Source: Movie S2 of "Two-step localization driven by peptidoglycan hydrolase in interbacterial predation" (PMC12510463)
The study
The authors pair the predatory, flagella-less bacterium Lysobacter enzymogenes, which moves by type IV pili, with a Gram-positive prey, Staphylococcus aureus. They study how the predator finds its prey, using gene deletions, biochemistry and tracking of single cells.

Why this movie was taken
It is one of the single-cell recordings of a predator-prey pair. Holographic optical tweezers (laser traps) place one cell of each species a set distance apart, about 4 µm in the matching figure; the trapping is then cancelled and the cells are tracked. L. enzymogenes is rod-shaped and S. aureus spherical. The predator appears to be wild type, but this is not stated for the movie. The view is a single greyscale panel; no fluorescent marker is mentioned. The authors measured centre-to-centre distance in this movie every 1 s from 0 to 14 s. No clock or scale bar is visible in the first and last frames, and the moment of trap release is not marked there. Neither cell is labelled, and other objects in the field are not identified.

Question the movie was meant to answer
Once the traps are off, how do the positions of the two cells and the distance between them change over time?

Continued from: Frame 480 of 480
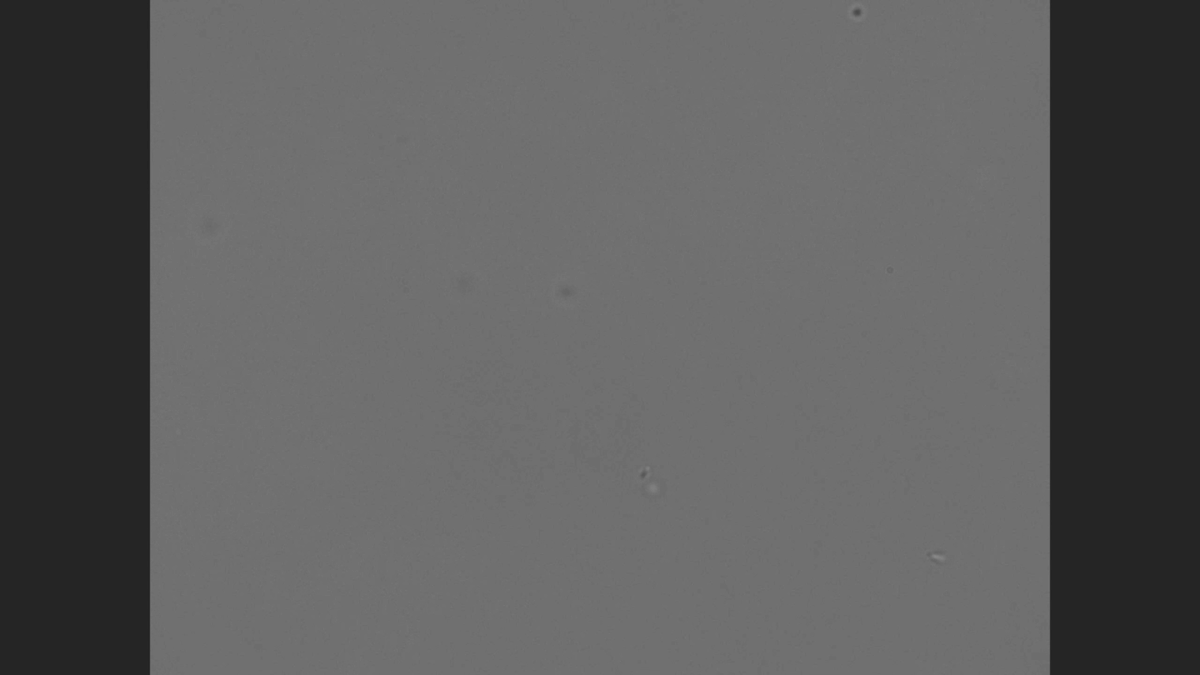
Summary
*Lysobacter enzymogenes* lacks flagella, so it can pull only with type IV pili that extend, attach and retract. In open liquid, a pilus attached to prey would move both cells, while Brownian motion and flow move everything. Times assume a movie of about 15 s, and distances assume a 4 µm start; on those scales the coccus diffuses at about 0.4 µm²/s, as a free sphere of about 1 µm in water should.

The pair stays fixed through frame 90 (about 3 s) while free cells drift past, then both cells come loose together, so the traps probably end then. *Lysobacter*, identified only by its later rod shape, is probably the initially crisper cell. The gap is 4 to 5 µm until about frame 150, narrows, reaches 2.2 µm at frame 215 (7 s), and reopens to 4.3 µm at frame 233. From frame 266 (8 s) it stays below 3.4 µm. Apparent contact at frames 391 to 444 (12 to 14 s) ends by frame 449, leaving about 2.2 µm at the end. Neither pili nor lysis are seen.

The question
Partly answered. After release both cells travel in the same general direction, and their projected separation falls irregularly from about 4 µm to about 2.2 µm. Frames 1, 182, 266 and 480 show the trend; frames 215 to 233 show the main reversal, and frames 391 to 449 the apparent contact and parting. Between frames 182 and 480 *Lysobacter* travels about 18 µm and the coccus about 16 µm, but the flat rod and a blurred rod also travel about 16 to 17 µm. Most of the travel is therefore shared flow. Two independently diffusing cells with this pair's random motion would end this close about one time in ten, so the predator's net gain does not establish active approach, and changing focus hides the true three-dimensional distance. In the study's companion recording, Movie S3, a similar pair released from the same spacing does not close up: its gap stays mostly between 3.5 and 5 µm and ends near 5.8 µm. The strain there is not stated, so it is a comparison, not yet a control.

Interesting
1. The pair stays within about 3.4 µm from frame 266 onward, roughly 7 s, and until frame 386 its relative random motion is about half that seen before. This could mean a slack pilus tether, but free diffusion would keep a pair this close about 15 to 40% of the time, and nearby cells also slow each other through the liquid. Confidence is low, with only one pair. Test: compare separation times for wild type, pilus-deficient and retraction-deficient predators, and predator with beads, while labelling pili.

2. The cells meet in view for almost 2 s, with the coccus first at a pole of the rod and then against its flank, and separate without visible lysis. This could be weak, reversible adhesion, or merely overlap at different depths, since the coccus leaves focus from about frame 429. Separation is clear; contact is uncertain. Test: use three-dimensional holographic tracking, and measure detachment force with the traps.

3. *Lysobacter* mostly shows its flank to the prey, its axis about 65 to 85° from the prey's direction until about frame 351. A pole comes round toward the prey only near frames 382 to 403, during the fastest approach to contact. If polar pili pull, sustained pulling should tend to turn a pole toward the prey, so this hints at weak or intermittent pulling, or none. Confidence is low because the rod tumbles out of plane. Test: label pili and a pole, then compare orientation with changes in separation.

